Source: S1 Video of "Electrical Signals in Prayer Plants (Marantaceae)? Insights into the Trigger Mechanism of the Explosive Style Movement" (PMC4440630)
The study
Prayer plant flowers have a style held in a hooded staminode (a modified sterile stamen) that carries a trigger appendage, which pollinators touch. The authors apply mechanical, chemical and electrical stimuli to dissected flowers of two species and record extracellular voltage, to ask how the style movement is set off.

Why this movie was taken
It is the example of mechanical stimulation in Donax canniformis, an untreated flower whose trigger appendage is deflected with a thin glass tube. Top: dissecting-microscope view of the isolated style and hooded staminode, fixed with plasticine in an acrylic chamber; a glass microelectrode is inserted slightly into the upper surface of the style. The reference electrode contacts the ovary side through water. Bottom: chart recorder filmed by a second camera; the pen traces extracellular voltage on gridded paper. No fluorescent marker is used. Frame interval, spatial scale and chart calibration are not stated for this movie.

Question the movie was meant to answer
What happens to the flower parts and to the recorded voltage when the trigger appendage is deflected, and how do the two relate in time?

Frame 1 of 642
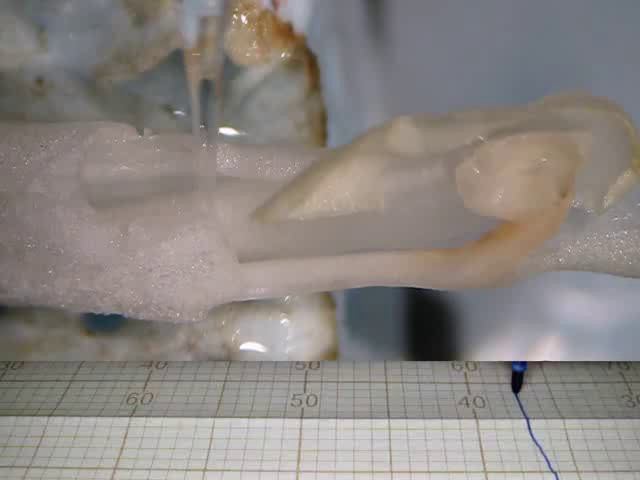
The Donax flower appears to be poised before its single explosive movement. The style runs from the ovary side into the hooded staminode, and the bent tissue at its far end still sits against the hood. The pointed flap running back from the hood toward the flower base is probably the trigger appendage. The boundaries between style and staminode are hard to resolve in this view.

In other work on Marantaceae, the hood holds the style under tension. When a pollinator pushes the appendage, the style curls rapidly and irreversibly, its stigma taking foreign pollen from the visitor while its own pollen is deposited on it. What is disputed is the trigger: deflection might simply upset a mechanical balance, or it might set off an electrical signal that alters turgor in style cells. The experiment tests whether a voltage change precedes the movement, accompanies it or follows it.

No probe touches the flap yet. The microelectrode rests at the basal part of the style, upstream of the hood, so it samples summed extracellular potential near that site rather than one cell's membrane voltage. Its trace slopes gradually without a sharp deflection, which suggests slow baseline drift, perhaps from electrode or wound settling. Without calibration, its size and polarity cannot be assigned.

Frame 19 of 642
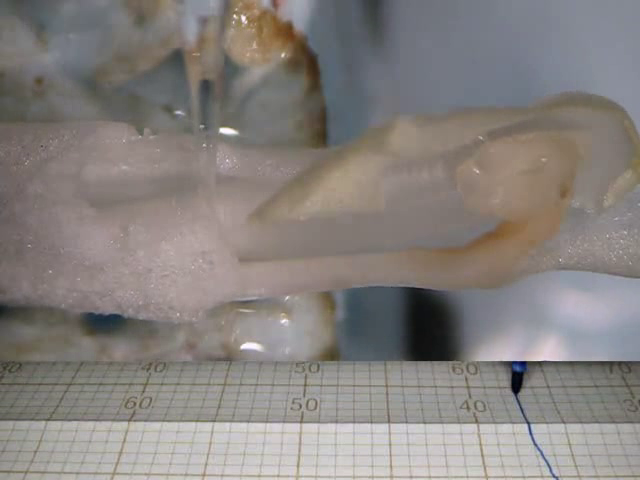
The flower stays poised: the style does not curl, and the hood and its bent far end keep their arrangement. The flap identified as the probable trigger appendage also holds its position relative to the hood, apart from a tiny shift too small to call a deflection, and no glass tube can be seen clearly touching it.

The recorded potential is equally quiet. The pen stays at essentially the same lateral position as the paper creeps forward, so any continuing drift is too small to resolve over this short stretch, and no fast voltage change appears. This gives a pre-stimulus baseline: with the microelectrode already in place, its presence in the tissue does not set off the movement during this interval. Whatever holds the style back, probably stored tension restrained by the hood, remains stable. The stretch cannot yet distinguish a mechanical release from an electrically mediated one.

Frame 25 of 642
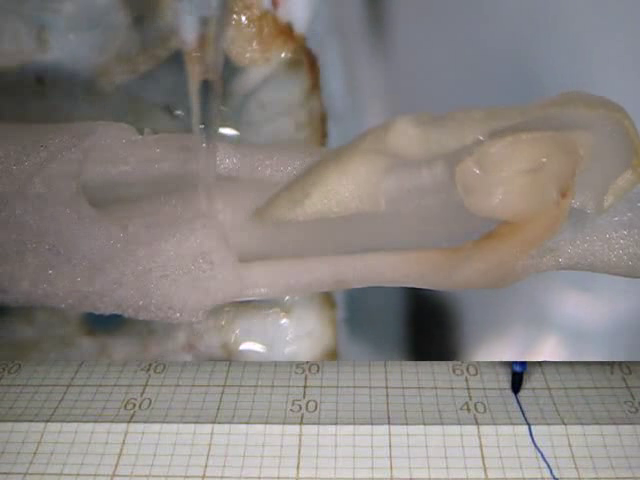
The flower is still poised, and neither the style nor the recorded potential has responded. The style keeps its bend at the hood, and the probable trigger appendage keeps its position apart from an apparent shift at its tip that is too small to count as a deflection. The hollow near the base of the flower looks deeper, but its outline stays in place while the lighting across the tissue changes, so this is shading and not a loss of turgor or a tissue movement. The experimenter's hand or tool coming into the light could be the cause, though no glass tube is visible at the appendage.

The pen holds its position through the lighting change, with no fast voltage deflection. The restraint on the style therefore remains intact, and this stretch only extends the quiet baseline against which a later response can be timed.

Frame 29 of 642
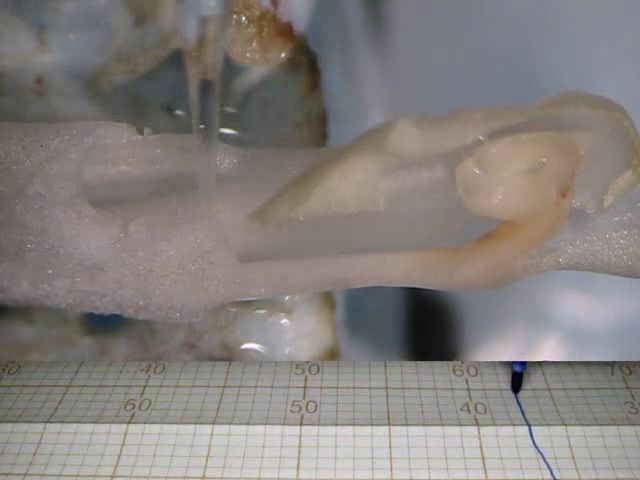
The flower remains poised: the style has not begun to curl, its bent end stays seated against the hood, and the pen shows no fast voltage change. The probable trigger appendage also holds still, with its tip and its attachment to the hood in the same places. Only the shading and sharpness of the tissue around it change, so nothing here counts as a deflection, and no glass tube can be made out against the appendage.

The changing light over the basal style is also no sign of turgor loss, because the tissue outlines and the electrode entry point hold their places. If the experimenter's tool is approaching, its shadow alone has provoked neither a movement nor a potential change. The style's restraint is still intact, so this stretch cannot yet say whether voltage leads or follows release.

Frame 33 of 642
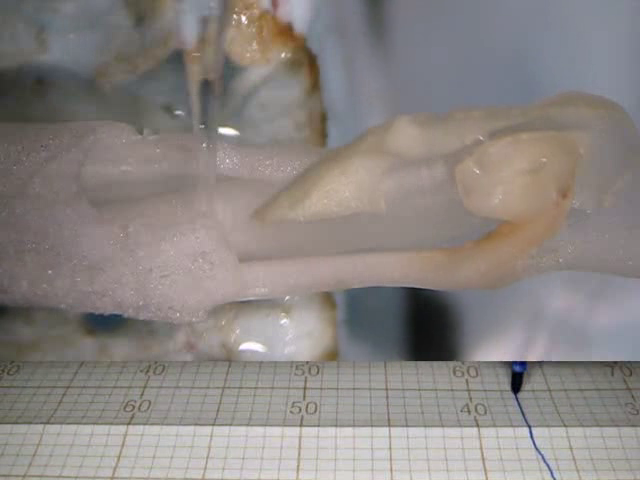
The flower is still poised while the stimulating tool begins to enter. The style stays straight along its length and bent where it enters the hood, and the recorded potential does not respond. The hood's far margin turns hazy while its outline stays put, and a faint out-of-focus streak appears in the background beyond it. The glass tube is therefore probably coming in above the focal plane, and the fading is its veil and not a change in the tissue.

The lighting brightens again over the basal tissue, and the hollow there looks shallower, but the surrounding outlines, the appendage's tip and the electrode entry point hold their places. That argues against the tissue swelling, losing turgor or letting the style slip. The pen keeps its lateral position, with no fast voltage change. The tube has not reached the appendage, so this is still pre-stimulus baseline: the restraint on the style holds, and the order of voltage change and movement remains untested.

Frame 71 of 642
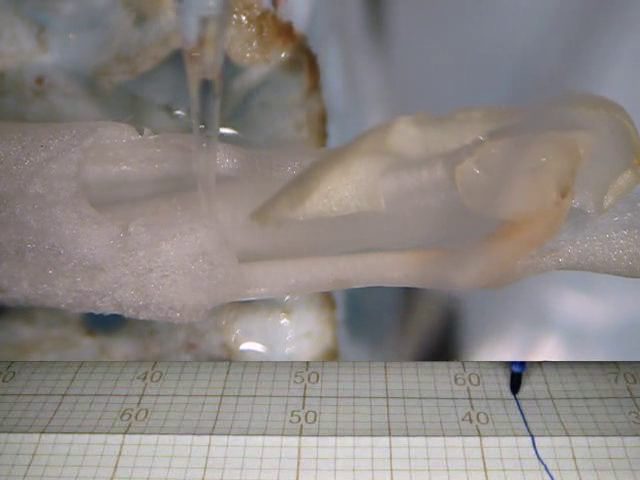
The flower is still poised while the stimulating tool comes in. An out-of-focus, translucent band passes over the far end of the flower, veiling first the hood's far margin, then the bent style end, then the neighbouring style. It is probably the glass tube held above the focal plane. The tissue's fading and clearing therefore come from the tool and not from changes in pigment or turgor: the hood margin reappears once uncovered, and the style bend keeps its outline beneath the veil.

The tube shows no clear contact with the probable trigger appendage, which keeps its shape and attachment. The pen also holds its lateral position as the paper advances, so the approach evokes no resolvable voltage change. The style's restraint remains intact, and the mechanical stimulus does not appear to have been delivered yet.

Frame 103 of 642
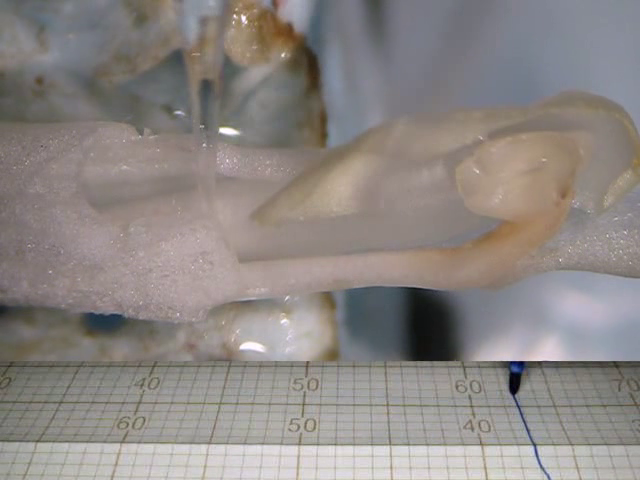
The flower is still poised, and the stimulus seems to be moving into position over the probable trigger appendage without yet loading it. The blurred tube slides from the far end of the flower toward the base. Its shaft first crosses the style, then clears it, so that its end now appears to overlie the rear part of the flap. The flap's pointed tip and its attachment to the hood hold their places, so the dimming of its rear part is the tube's veil and not tissue bending. Any contact is too light to displace it, or the tube is still above it.

The uncovered style keeps its full bend into the hood, showing that its restraint has not slipped. The pen also keeps its lateral position while the paper creeps forward, so the basal style gives no resolvable voltage change. Neither movement nor an electrical signal has preceded visible deflection, which fits both a mechanical and an electrical trigger.

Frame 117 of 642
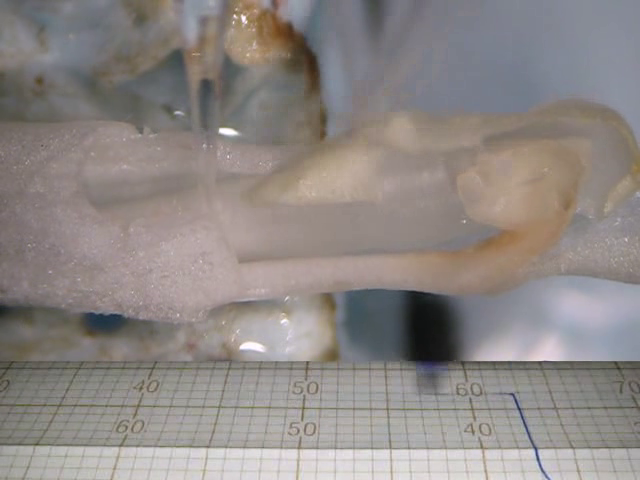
The stimulus has now reached the flower: the tube loads the trigger appendage, and the recorded voltage breaks from baseline. Through frame 113 the tube slides over the rear of the flap to the notch where flap meets hood, while flap and pen hold still. At frame 115 the flap's tip has just begun to tilt, and the pen makes its first small step off the slow baseline, while the hood and bent style end are still motionless. By frame 117 the flap has tilted clearly away from the style, and the hood and style end have shifted a little the opposite way. That looks like a lever pivoting under load.

At frame 117 the pen is caught mid-swing, blurred, leaving a nearly horizontal line on slowly moving paper, so the potential is changing fast. The style keeps its bend and has not curled, although its small displacement could be the first slip of its restraint.

The voltage change thus starts together with the first deflection of the appendage, within this sampling, and just ahead of any visible shift of the hood. That could mean an electrical response of strained cells. Strain carried through the tissue to the electrode could also do it, even though the electrode entry looks steady up to this point. Precise ordering also depends on how well the two cameras are synchronized.

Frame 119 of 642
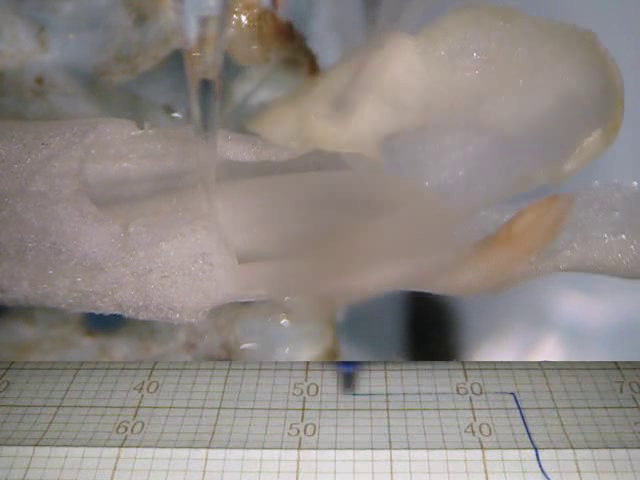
The flower has fired: the hood has lost its hold and the style is moving explosively. Between these two samples the hood and trigger appendage swing together away from the style, turning the hood's broad face into view. The rounded style end no longer sits inside it, and the free style dissolves into motion blur, so the curl's final form cannot be read yet. The slender strip with a darker tip beside it stays put and sharp, so it is probably a separate stamen or staminode part and not the style. The small slip at frame 117 was therefore probably the start of release. In other work, Marantaceae styles move in 0.03–0.2 s, faster than water could redistribute through such tissue, which points to stored elastic tension (PMC6309734).

The potential keeps changing in the same direction, and the pen roughly doubles its excursion. It covers about the same distance as in the previous step, so it may be running at the recorder's own top speed and lag the true voltage.

The tissue around the electrode is also disturbed at this moment. The electrode's shaft stays still, but glistening tissue next to it pulls away, a dark gap opens, and the moisture glints on the shaft vanish. Part of the signal could therefore come from a changed electrode contact as well as from strained style cells.

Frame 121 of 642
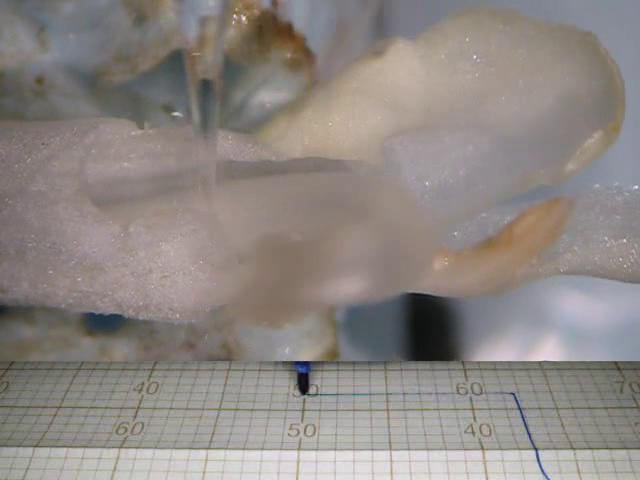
The released style is rolling into its curl. Its far part has withdrawn from beside the hood and bends back toward the base, forming a rounded arc with a darker blurred mass at the inner end, probably the style head with the stigma. The hood and appendage hardly move further, so the style now appears to bend by itself, most likely by relaxing stored tissue tension. Blur, from motion or from the curl lifting out of focus, hides whether it is complete. The neighbouring dark-tipped strip is uncovered as the style retracts and does not move with it.

The potential moved further in the same direction, but by a smaller step than before, and the pen is now sharp, so the voltage change is slowing or near its extreme. Most of the excursion thus overlapped release and curling. A response of style cells and strain at the electrode both remain possible. The electrode and the tissue that pulled away from it stay put during this step, so any further contact change is not visible.

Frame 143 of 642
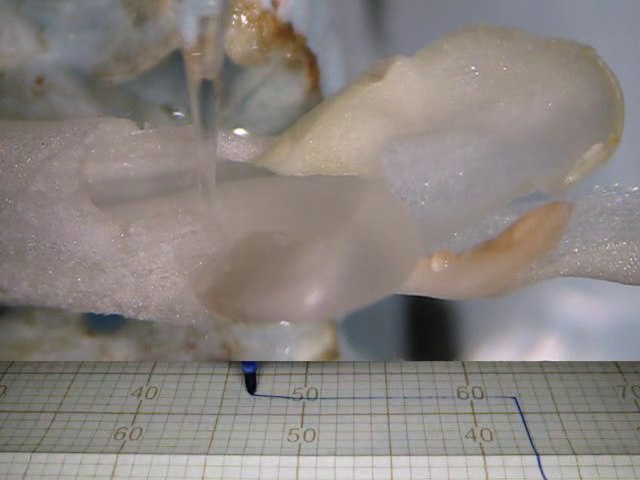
The style completes most of its curl and then only tightens it slowly. The broad style head, probably carrying the stigma, swings a little further toward the base and sharpens within the first third of this interval. After that it nearly holds still, while the outer margin of the arc keeps drawing back from the hood. This could be tissue creeping toward its resting shape with its tension nearly spent. It could also be slow water movement: in Goeppertia bachemiana, cells on the lower side of the style are larger after release, apparently through water uptake (PMC6309734). The hood stays swung aside, and nothing suggests the style is recovering.

The potential keeps moving in its original direction and adds roughly a quarter to the earlier excursion, but unevenly. The fast swing nearly stops within a few frames, then the potential moves on in a slower second phase and slows again toward the end. Voltage change therefore has at least two components, one tied to the burst of movement and one that outlasts it. Brief movement alone cannot easily explain the second. Ion fluxes in strained style cells could contribute, as could continuing tissue creep around the electrode, although its entry point looks steady here. Uneven pen travel may also add to the irregularity.

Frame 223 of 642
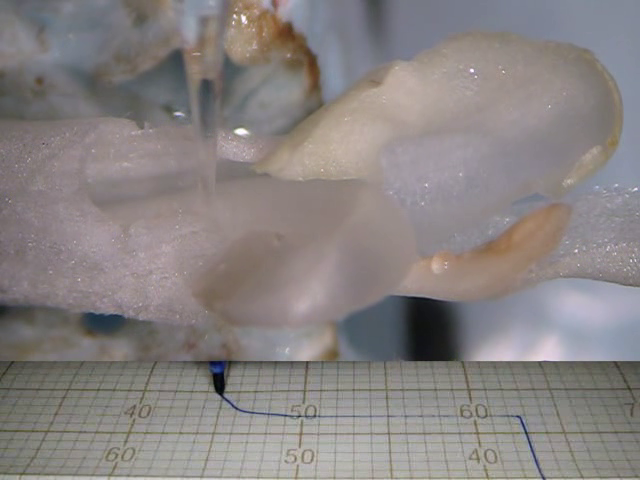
The flower has passed into slow relaxation: the style is essentially curled and its tissue now only creeps. The style head sinks slightly further toward the base and the arc's outer margin draws in a little, while the displaced hood settles by a similarly small amount. No part of the style uncurls, so nothing yet resembles a reset of its tension.

The potential is still moving in its original direction, adding roughly an eighth to the excursion already drawn. Most of that comes early, after which the pen advances slowly and fairly steadily without turning back. The signal has not begun to repolarize. Because the frame interval is unknown, that alone does not exclude an action potential, which in plants can include slow phases: in the Venus flytrap, slow stages of repolarization and recovery follow the fast ones (PMC7809347). The sustained shift could also be a lasting change in the tissue, perhaps altered ion or water distribution in compressed and stretched style cells. Gradual change around the electrode as the tissue settles could look the same, although its entry point stays steady. Voltage and movement decay together here, which links them but does not show cause.

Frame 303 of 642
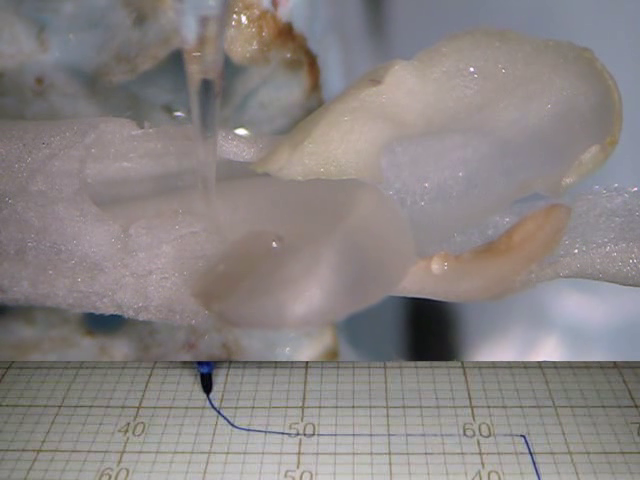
The style has nearly settled into its curled state, and the tissue's electrical state is levelling off with it. The style head keeps its position, the arc's outer margin draws in only marginally, and the displaced hood shifts by a similarly tiny amount. Little stored tension therefore seems left to relax, and the style does not recover toward the hood.

The potential still creeps in its original direction, but adds only about a twenty-fifth to the earlier excursion, against roughly an eighth over the preceding interval of equal length. The trace is bending toward the paper's direction of travel, approaching a plateau without repolarizing. This strengthens the case for a lasting shift, perhaps from redistributed ions and water in the deformed style, though a permanently altered electrode contact would also plateau.

A small glint appears early beside the dimple on the style head and persists. It is probably a moist surface catching light as the tissue tilts; secretion of a droplet cannot be excluded.

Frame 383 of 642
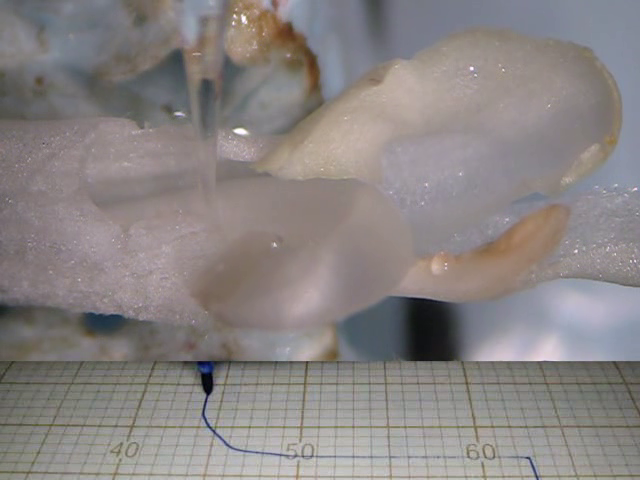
The flower has reached a near-steady post-release state, both mechanically and electrically. The style stays fully curled, with its outer margin drawing in and its lower edge sinking only barely, while the hood stays swung aside. Residual tissue creep is therefore almost spent, and nothing is resetting the style for a second movement.

The recorded potential has levelled off at its extreme. The pen holds the same lateral position for almost the whole interval while the paper advances. The line appears to hook back toward baseline mainly because the grid fans out in this oblique view, though in the last few frames the pen may just begin to move that way. The sustained extreme shows that the signal does not reverse as soon as the movement ends. With no time scale it cannot rule out a slow action potential. Lasting ion or water redistribution in the deformed style remains possible, as does a permanently altered electrode contact, and the plateau alone cannot separate them.

The glint by the dimple has not grown, which favours a moist reflection over continuing secretion.

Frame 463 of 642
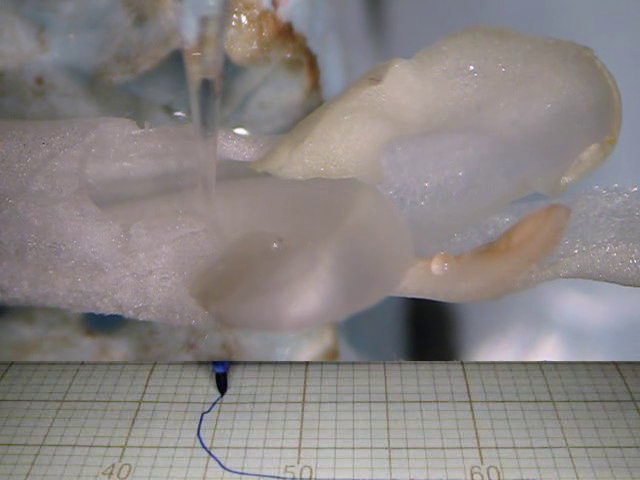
The tissue's electrical state has begun to recover while the style itself stays still. The style remains fully curled, its head and outer margin holding their places, and the hood stays swung aside, so no mechanical reset accompanies the change.

The potential leaves its plateau and heads back toward baseline, first in a small abrupt step early in the interval, then in a slower, fairly steady drift. After allowing for the slanting grid, it has regained only about a twentieth of the excursion. The plateau at frame 383 was therefore a turning point, and the shift is not wholly fixed.

Voltage and movement now part ways: the potential can reverse without the style uncurling. Style cells may be slowly restoring their ion gradients, which would make a slow, reversible electrical response more plausible than before. The abrupt step, however, looks more like a small change in electrode contact or a sticking pen, and electrode drift could also produce the slow return.

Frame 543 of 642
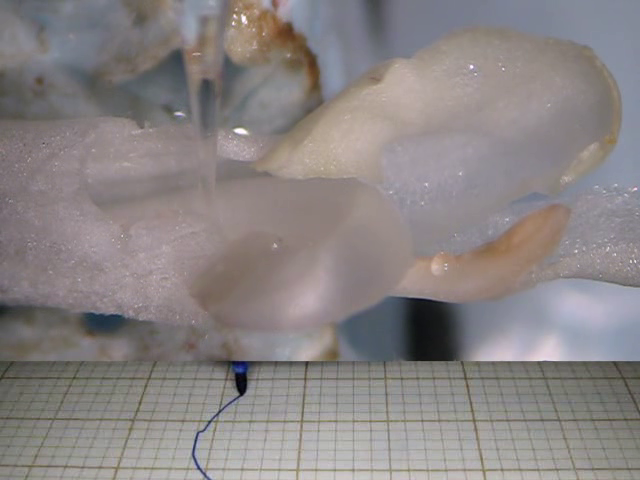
The tissue's potential keeps recovering while the style stays mechanically spent. The style remains curled against the flower base, its head and outer margin not visibly moving, and the hood stays swung aside. The pen drifts smoothly back toward baseline without another abrupt step, bringing the total recovery to roughly a tenth of the excursion. The isolated step noted at frame 463 was therefore not needed to sustain the return, and still looks like a contact or pen artefact.

The return quickens, since the newest line leans more strongly across the paper. A single passive decay toward baseline would instead slow down. Quickening does not require an active process, however: just after a rounded peak, any signal made of one fading and one growing component first speeds up. Membrane pumps or changing channels repolarizing style cells could supply such a component, and so could slow drift at the electrode, even though its entry point looks steady. Either way, the potential recovers without any uncurling, so holding the curled shape does not require the peak voltage to persist.

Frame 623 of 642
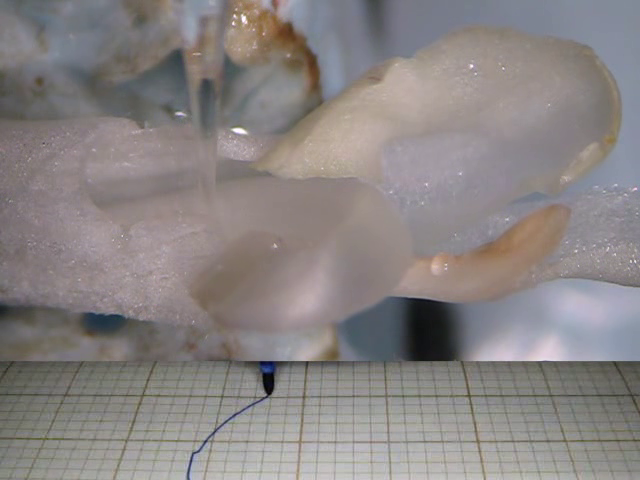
The style tissue keeps recovering electrically, and faster than before, while the flower stays mechanically spent. The pen advances smoothly toward baseline with no step or reversal, and the newest line leans further across the paper. The total recovery is now about a fifth of the excursion, compared with about a tenth at frame 543. The return speeds up through the first two thirds of this interval and then stops quickening.

A return that accelerates and then steadies is the middle part of a slow recovery curve. It would fit pumps or channels restoring ion gradients in the style cells, but overlapping passive processes or drift at the electrode junction would give the same shape, so a cellular origin remains unproven.

The style holds its curl, its head and outer margin keep their places, and the hood stays swung aside. The curl therefore outlasts part of the voltage shift, as expected if released tissue tension fixed the new shape. Full electrical recovery has not been seen, and this late phase cannot settle whether voltage triggered release or followed tissue strain.

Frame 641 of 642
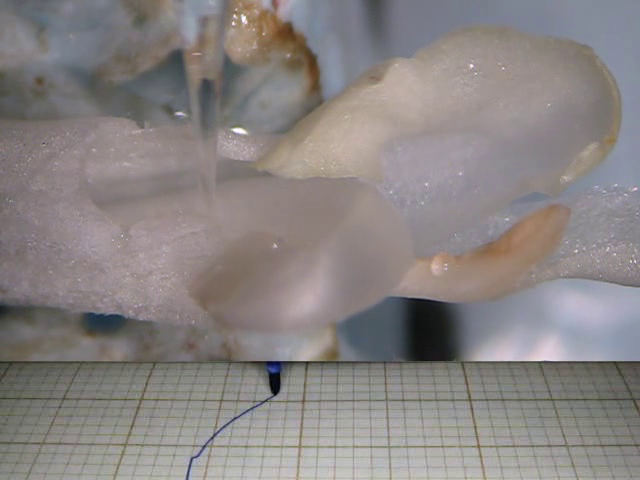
The style tissue is still recovering electrically as the recording ends, and the flower stays in its spent, curled state. The pen moves smoothly toward baseline with no step or reversal, adding only a few hundredths of the excursion, so recovery totals just over a fifth. The rate looks steady here, with no clear further quickening. That is compatible with slow ion redistribution or pumping in the style cells, but equally with drift at the electrode.

The style head, the arc's margin and the swung-aside hood all hold their places, so the curl persists while the potential changes.

Overall, deflecting the appendage was followed almost at once by release and a large, long-lasting voltage shift that outlasted the curling. Release of stored tension probably drove the movement. The first small voltage step came with the first tilt of the appendage, just before the hood visibly slipped, and most of the shift accompanied release. Tissue strain or a disturbed electrode contact could produce both, so this movie cannot show that voltage was the trigger. In the study's companion movies, voltage and movement can separate: in Goeppertia a chloroform droplet shifts the potential while the style stays in place for many frames, and electrical pulses leave a Donax style unreleased. Both argue against a voltage change being sufficient.

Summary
The Donax flower stores tension for one explosive movement, with the hooded staminode restraining the style. Through frame 113 this system stayed poised, with only slow baseline drift even as the glass tube came in from about frame 33. At frame 115 the trigger appendage began to tilt and the voltage took its first small step, while hood and style end were still motionless. By frame 117 the hood and style end had shifted slightly and the voltage was changing fast. By frame 119 the hood had swung away and the style was free. By frame 121 it was rolling toward the flower base, with about two-thirds of the eventual voltage excursion already drawn.

Curling was mostly complete by frame 143, while the voltage went on in a slower second phase. Tissue creep then faded as the potential reached a plateau, from about frame 311 to 379. From about frame 381 the potential moved back, regaining just over a fifth of its excursion by frame 641, while the style stayed curled. Released tissue tension probably drove the curl. Slow ion or water redistribution may explain the later voltage, but electrode effects remain possible. Times are frame numbers because the frame interval is not stated.

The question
The movie answers this partly. It clearly shows that deflecting the appendage is followed within a few frames by hood displacement, style release and a large voltage shift (frames 115–121). The shift outlasts the rapid curl, then partly reverses without uncurling (381–641).

At onset, a voltage step of under a hundredth of the excursion coincides with the first tilt of the appendage, and fast change with the first slip of the hood. Camera synchronization and recorder lag are unknown, and tissue beside the electrode pulled away during release, so strain, electrode disturbance and a cell response cannot be separated here. Chart calibration is also missing, so amplitude and polarity cannot be assigned.

The companion movies argue against an electrical trigger. In Goeppertia, the pen moves only after the style is already moving, whether after chloroform (S2) or when the hood is removed from a narcotised flower (S4). In S2 the droplet also shifts the voltage long before the style moves. Electrical pulses do not release a Donax style (S5). A later paper by members of the same group concludes from this study that release is mechanical (PMC6309734).

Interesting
1. The potential recovers while the style stays curled (frames 381–641), and its return quickens until about frame 600, then holds a roughly steady rate. Style cells may be restoring ion gradients, but overlapping passive processes or electrode drift would look similar. Confidence is high in the partial return, low in its cause. Longer recordings with metabolic inhibitors, dead tissue and a second electrode would test this.

2. The hood swings aside together with the appendage and stays there (frames 119–641). The staminode may itself be prestressed, braced against the style, or the tube's push may have displaced it. The displacement is clear, but its cause is uncertain. Cutting the style before deflection, and measuring hood recoil and force, would separate these.

3. A pale bead lies on the strip left behind after release (frames 121, 383 and 641) and cannot be made out there beforehand. It could be displaced pollen, fluid, or a structure the style had hidden. Confidence in its identity is low. Closer imaging before and after release, with pollen staining, would identify it.

